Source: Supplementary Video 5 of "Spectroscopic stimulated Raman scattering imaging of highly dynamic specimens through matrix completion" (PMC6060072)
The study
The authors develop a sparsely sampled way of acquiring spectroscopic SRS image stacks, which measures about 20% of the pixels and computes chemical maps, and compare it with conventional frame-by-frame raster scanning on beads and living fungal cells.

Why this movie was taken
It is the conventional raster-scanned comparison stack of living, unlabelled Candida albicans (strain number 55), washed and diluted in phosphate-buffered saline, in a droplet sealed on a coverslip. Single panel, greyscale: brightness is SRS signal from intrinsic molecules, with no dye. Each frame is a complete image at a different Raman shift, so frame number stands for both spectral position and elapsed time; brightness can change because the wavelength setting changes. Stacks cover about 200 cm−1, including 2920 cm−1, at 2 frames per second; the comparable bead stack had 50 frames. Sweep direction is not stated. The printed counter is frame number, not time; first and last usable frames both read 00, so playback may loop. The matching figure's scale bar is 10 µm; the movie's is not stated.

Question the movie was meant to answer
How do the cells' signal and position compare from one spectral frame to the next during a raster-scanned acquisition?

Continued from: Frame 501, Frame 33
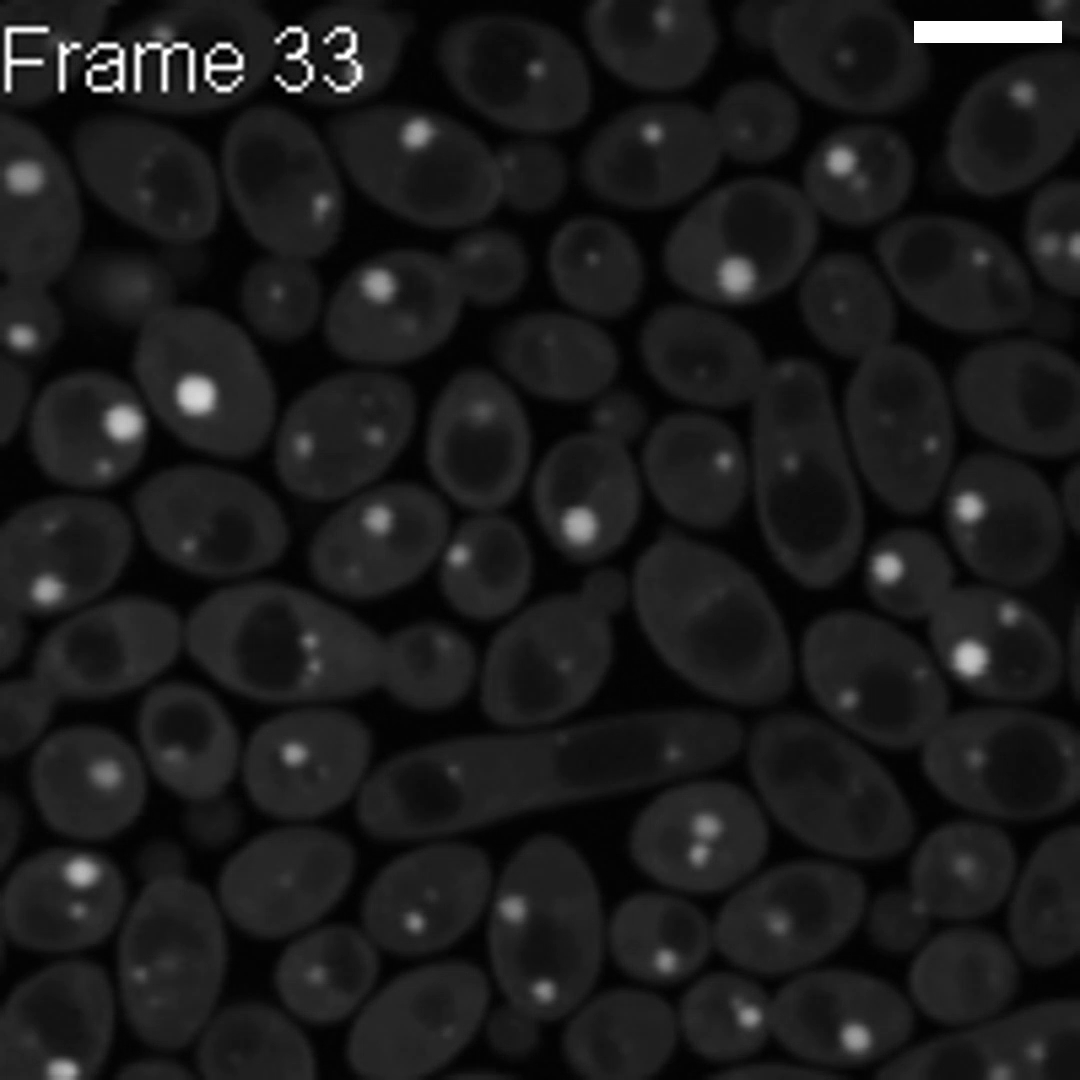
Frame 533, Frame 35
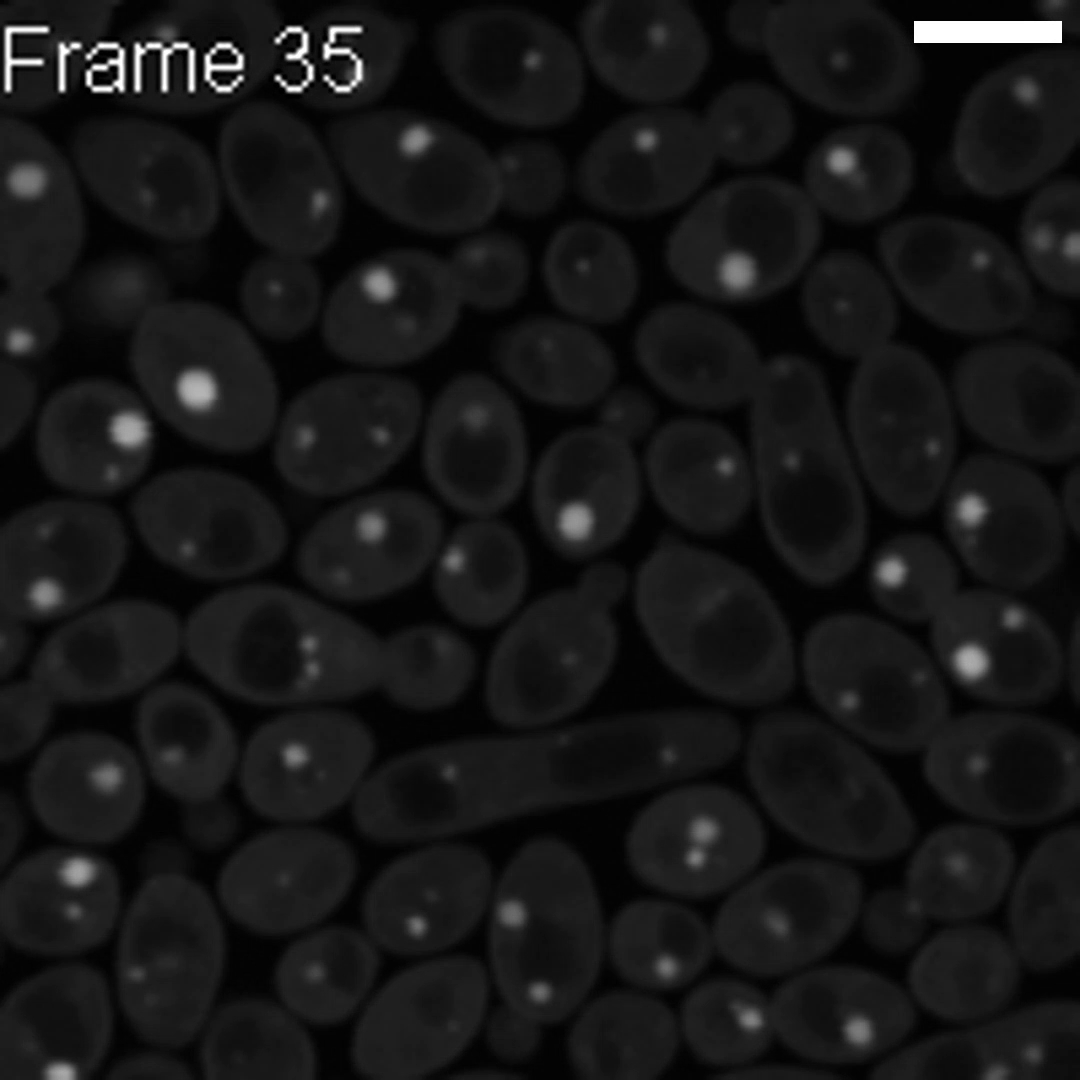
The yeasts' cytoplasm and lipid droplets keep losing signal together as the sweep moves further down from the protein CH₃ band. Both fade through 34 and 35 in every cell, the cytoplasm by about a fifth and the droplets by somewhat less, so the biggest droplets stay well above the cytoplasm and the protein-to-vacuole contrast shrinks. Lipid breakdown would not run this evenly in 1 s. No further droplet rise appears, but the slower lipid fade fits acyl CH₂ still contributing.

Two touching yeast with the largest droplets slide past each other in opposite directions, each carrying its droplet as a unit. If the scale bar is 10 µm, as in the matching figure, each moved about half a micrometre. Thermal motion could move free cells this size by roughly that much in 1 s, less if they lie on the glass, so this local slip need not be driven by the same push or flow that carries the yeast around the elongated vacuolated cell. The budded-looking pair hardly moves, perhaps because it is stuck to the glass. The filament-like cell slips slightly but does not lengthen.

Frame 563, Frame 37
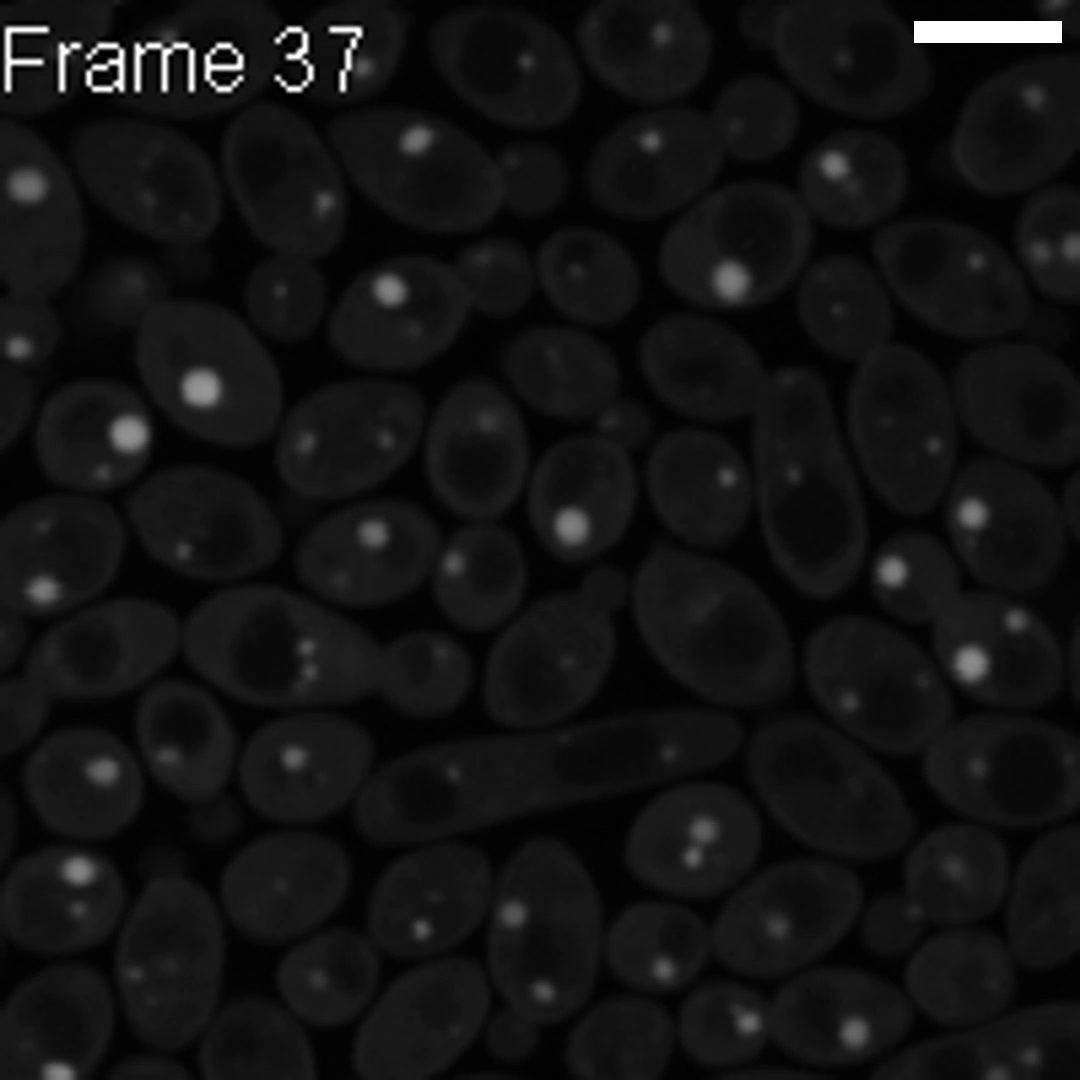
The yeasts' neutral lipid and protein-rich cytoplasm keep moving off resonance. Large droplets dim through 36 and 37 in every cell yet remain far above the cytoplasm, which keeps falling toward background by the larger fraction. Lipid outlasting protein suits the low-wavenumber side of the C–H region, where acyl CH₂ still contributes and protein CH₃ does not.

The collective motion seen throughout the sweep is especially clear here. About half a dozen neighbouring yeast, including the elongated vacuolated cell, slip together toward the filament-like cell, by roughly half a micrometre or more if the bar is 10 µm, while the filament-like cell barely moves and does not lengthen. This is the direction the same yeast have taken since the start. Independent thermal jostling would neither align so many cells nor persist for so long, so local flow or contact pushing probably drives it.

A small round yeast within this group changes its outline, and a vacuole becomes clearer beside its granule. The cell has probably rotated, bringing a different section into focus.

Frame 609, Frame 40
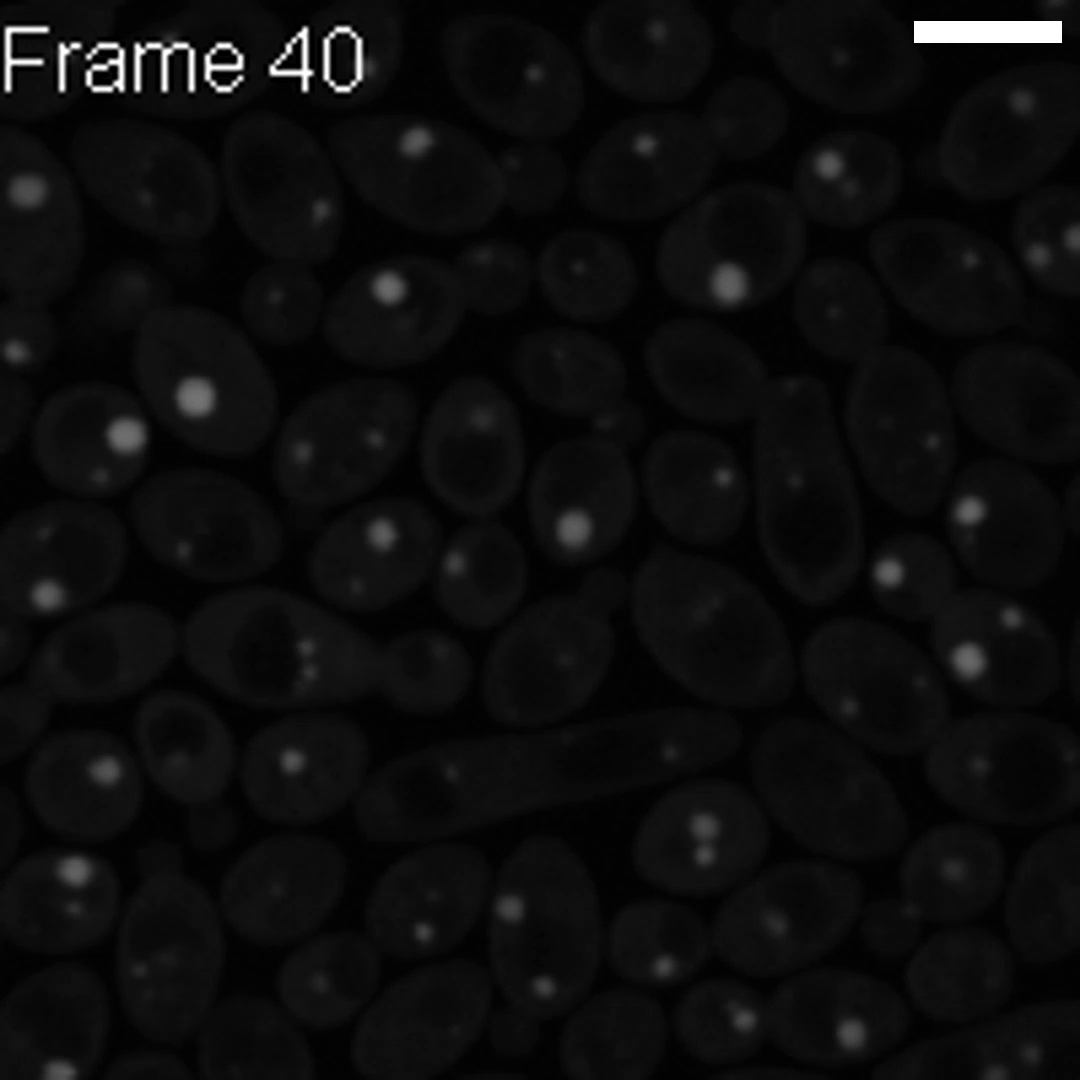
The yeasts' protein-rich cytoplasm has dropped far off resonance while the lipid stores still report clearly. Through 38, 39 and 40 both fade in every cell, the cytoplasm by about a third and droplets by about a quarter, so vacuoles become hard to outline even though they are surely still there. Densely packed acyl chains, whose CH₂ stretch near 2850 cm⁻¹ lies below the protein band, probably keep droplets visible. No separate second lipid rise has appeared, so this contribution shows only as a slower fade.

A yeast holding two droplets, just beyond the filament-like cell, slides by about half a micrometre (if the bar is 10 µm) as its droplets swing into a new alignment. The cell has probably rotated, though the droplets could have rearranged inside it. The small vacuolated yeast near the budded-looking pair also looks rotated: its bright body shifts beneath the vacuole and weakens more than other droplets.

The yeast around the elongated vacuolated cell keep drifting the same way, more slowly and with more scatter, and the slide does not spread across the layer: the budded-looking pair and filament-like cell stay put, without growth.

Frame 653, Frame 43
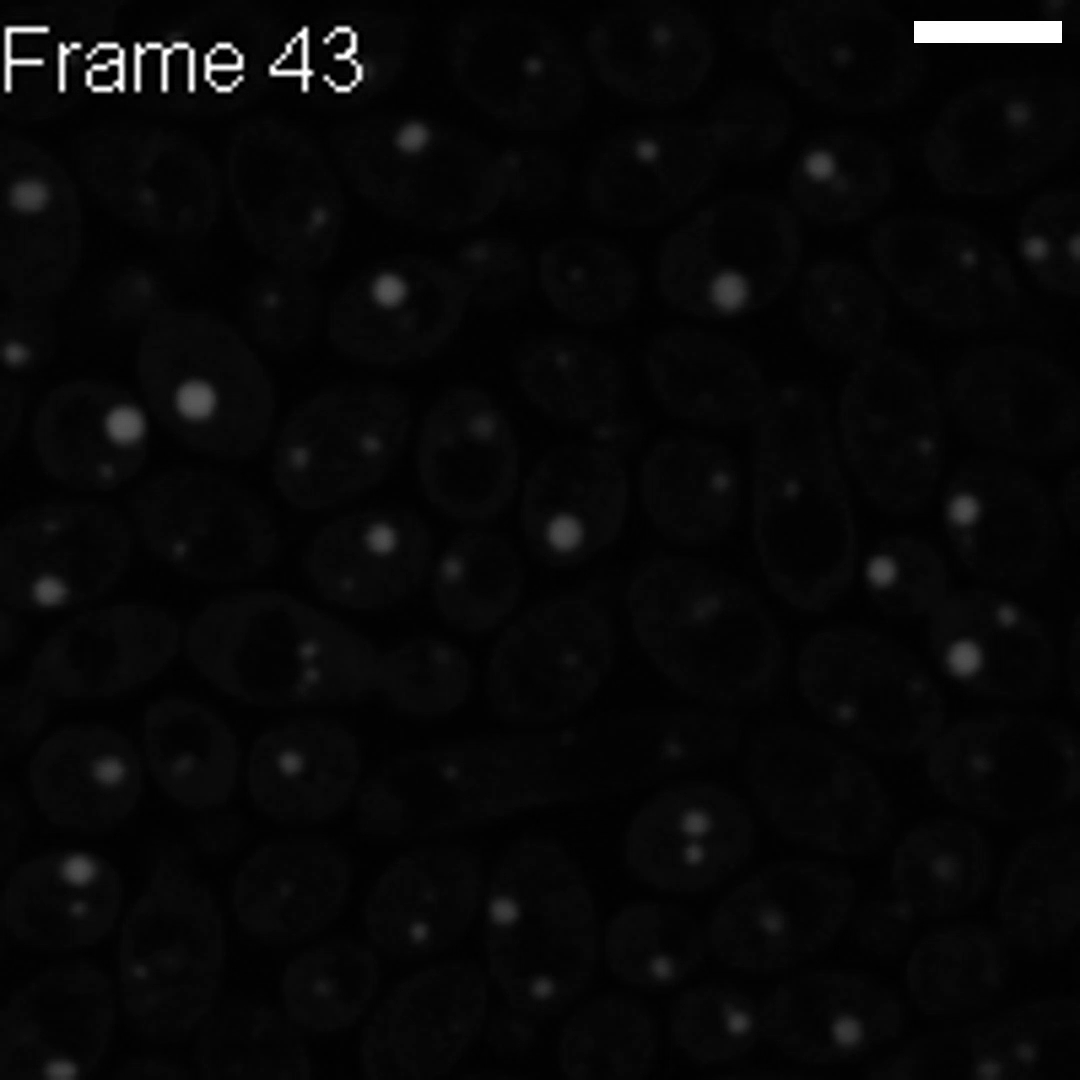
The yeasts' protein-rich cytoplasm halves, falling close to background over about 1.5 s, while the lipid stores lose only about a quarter, so the large droplets are now nearly all that reports clearly. The fade runs through every cell together and is therefore spectral. Acyl CH₂ near 2850 cm⁻¹, below the protein band, explains why lipid lasts. The two bodies along the budded-looking yeast's vacuole also outlast its cytoplasm, which supports reading them as small lipid droplets.

Several yeast beyond the filament-like cell's far end, including the two-droplet cell, slip the same way by about half a micrometre (if the bar is 10 µm), while a few at the opposite side edge toward them. The elongated vacuolated cell and its neighbours continue toward the filament-like cell. In one small yeast a companion droplet almost disappears as its main droplet persists, probably because rotation carried it out of focus. No growth is resolved.

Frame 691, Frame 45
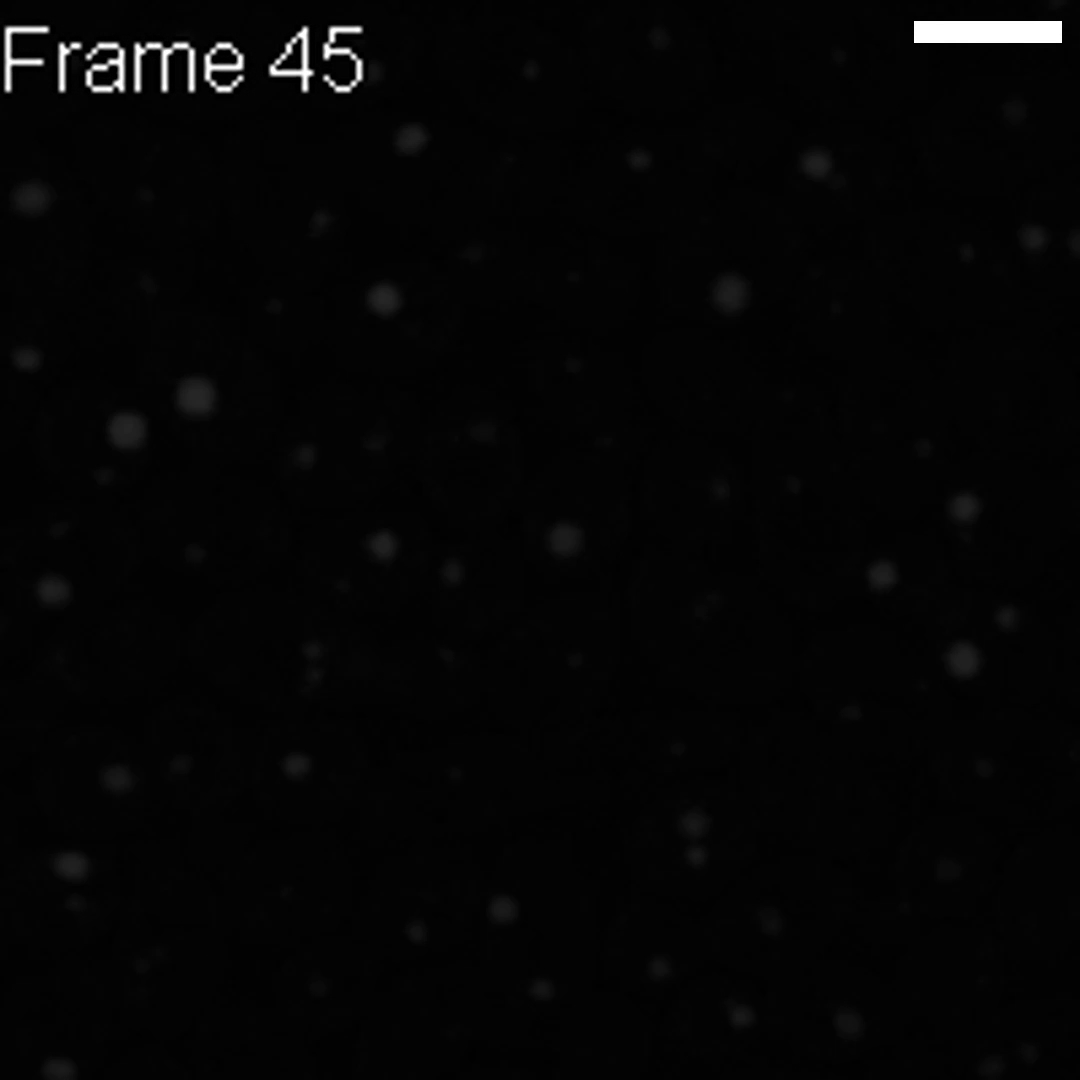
The yeasts' protein-rich cytoplasm has dropped out of detection and their lipid stores are following, so large droplets are now the only clear markers of most cells. Droplets fall to a little under half their signal in about 1 s across the whole field. The shared speed means spectral detuning below the lipid CH₂ band, not lipolysis; in the matching bead stack both bead types also drop steeply over these last steps, so falling laser power or overlap probably adds to it.

The ending differs from the start, when the saline and cytoplasm were faintly visible and two droplets looked darker than their surroundings. Oil holds little water, so early water O–H and a near-silent region below lipid CH₂ at the end are what a downward sweep gives. No tiny spot now outshines the large droplets, which gives no support to broad absorption by the early granules.

Droplets in neighbouring yeast still shift differently, several by about half a micrometre (if the bar is 10 µm), so whole-cell motion probably continues. Lost outlines leave vacuoles and growth unassessable.

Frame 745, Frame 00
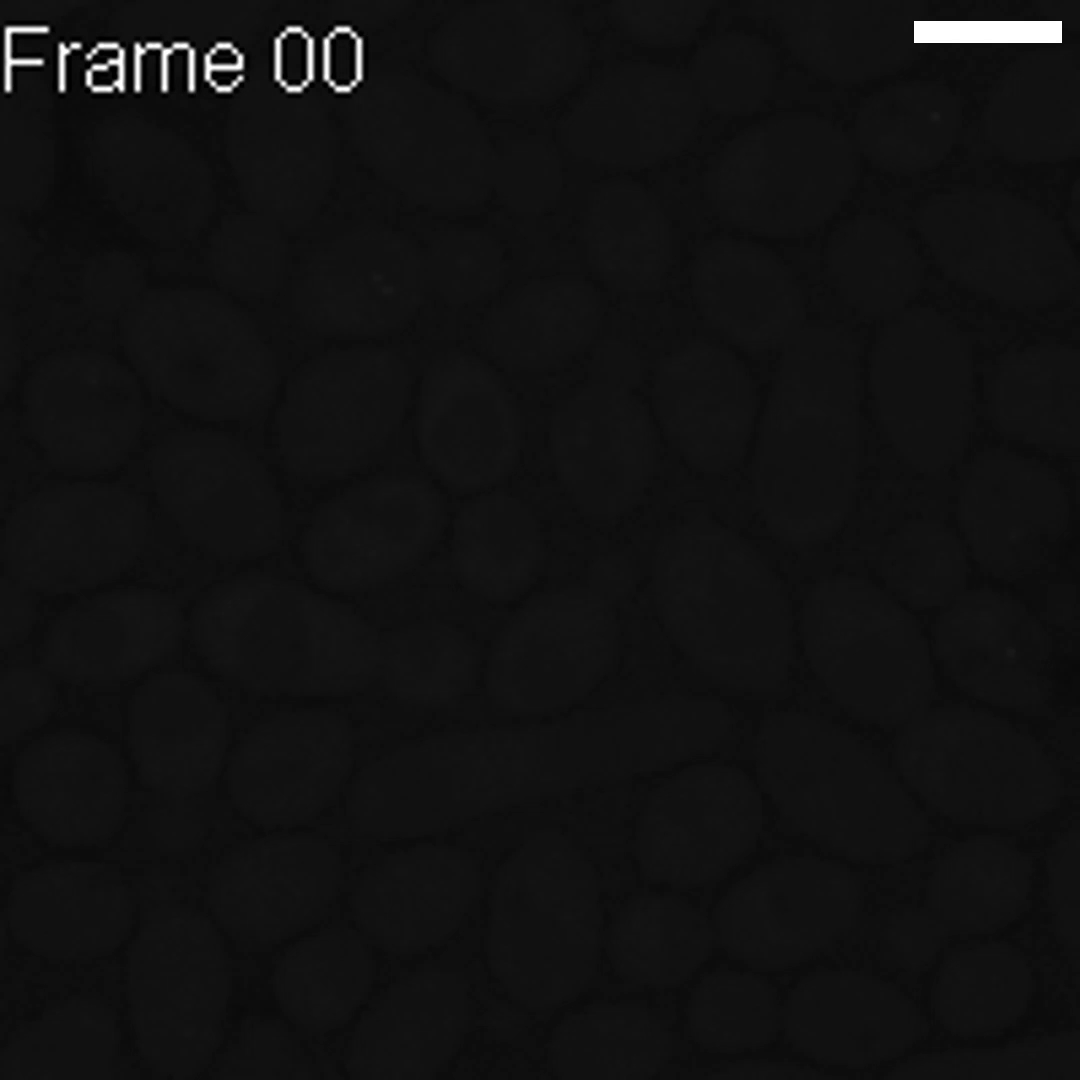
The yeasts' lipid droplets fade almost completely through 48. Then the protein-rich cytoplasm is faintly detectable again and droplets no longer outshine it, almost certainly because playback has returned to the first spectral setting. The counter reads 00, with vacuoles and tiny bright granules as at the opening, so this is neither droplet loss nor recovery.

Placed beside the end of the sweep, it shows the net drift, which is large and organized. About a dozen yeast around and beyond the elongated vacuolated cell have moved together toward the filament-like cell by roughly half a cell length, while the filament-like cell and most of the yeast beyond it have moved less than a tenth of one. The dark body in one yeast, its large unexcited droplet, lies nearly a droplet's width from where that droplet ended. Such shifts would seriously mismatch point-by-point spectra. The yeast look large for *C. albicans* if the bar is 10 µm, so micrometre distances may be overestimates.

The saline also gives signal here but almost none at 45. Water O–H in a downward sweep explains this; vacuoles are slightly above saline but below cytoplasm, as watery compartments with little protein would be. No growth can be inferred from this repeat.

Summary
The yeast appear to hold their chemistry steady while the sweep makes different compartments visible. At 00, saline, cytoplasm and vacuoles all give a weak, probably water-dominated signal, and neutral lipid droplets are dark or inconspicuous. Droplets emerge by 05–07 (about 3 s) and pause near 12–13; cytoplasm follows by 13–18 (6.5–9 s), revealing vacuoles as protein- and lipid-poor compartments. Cytoplasmic signal peaks near 26 and droplet signal near 28 (about 14 s). Cytoplasm then fades faster, leaving mainly droplets by 43–45 (about 22 s) and almost nothing by 48. These changes are too synchronous and fast for lipid or protein turnover, so they report Raman shift, perhaps modified by laser power. The order fits a downward sweep: water O–H, =C–H of unsaturated lipid, protein CH₃, then lipid CH₂. The steady loss of saline signal and the band order in the matching bead stack support it. Meanwhile about a dozen yeast around and beyond the elongated vacuolated cell slide together throughout the sweep toward the filament-like cell, probably through local flow or contact pushing, with smaller jostling and rotation added. Small granules also move inside cells. No bud or filament growth is resolved. The closing 00 is playback looping, not recovery.

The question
The movie answers this partly. Signal changes are clear: droplets and cytoplasm follow different courses (00, 07, 16, 27, 37, 45), while vacuoles remain weak. Position also changes clearly. A typical cell moves only about 2% of its length per step, but the steps add up: from 16 to 37 (about 10.5 s) one vacuolated yeast with a large droplet slides by roughly a quarter of its length, more than one droplet diameter, and over the whole sweep by more than half its length. The drifting yeast keep the same direction from early to late, and touching cells tend to move alike, so this part is directed and regional. The filament-like cell and most of the yeast beyond it hardly move. Because the drift is regional and some cells rotate, one global alignment could not restore point-by-point spectra; cell-by-cell tracking could recover much of it for large droplets. Granules can change within 0.5 s. Without a wavelength axis, power calibration, confirmed scale or sparse stack of the same cells, the movie cannot give absolute spectra or show that sparse sampling does better.

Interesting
Lipid stores differ greatly between neighbouring yeast (27, 37): some hold one large droplet, as is common in this species (PMC13191723), while others, including the filament-like cell, hold only small spots. Age, nutritional history or growth form could explain this. I am confident of the in-plane difference but not its cause; volumetric imaging with a neutral-lipid dye and bud-scar staining would test it.

Tiny granules shine at 00, when large droplets do not, and some move quickly. They may be absorbing granules or loose vacuolar bodies; identity is very uncertain, and these may be separate populations. Detuning or delaying one laser would test for non-Raman signal, and polyphosphate and vacuole-membrane dyes would test chemistry and location.

Two small bodies on the edge of the large budded-looking yeast's vacuole keep the same spacing and place from 13 to 43 (about 15 s), unlike the tumbling granules. Their lipid-like signal course makes droplets likely. Being held there suggests docking at the vacuole membrane, as before the microautophagy of droplets in starved budding yeast (PMC5462540), or merely being wedged against it. Cells with lipid and vacuole markers, comparing autophagy mutants, would distinguish these.

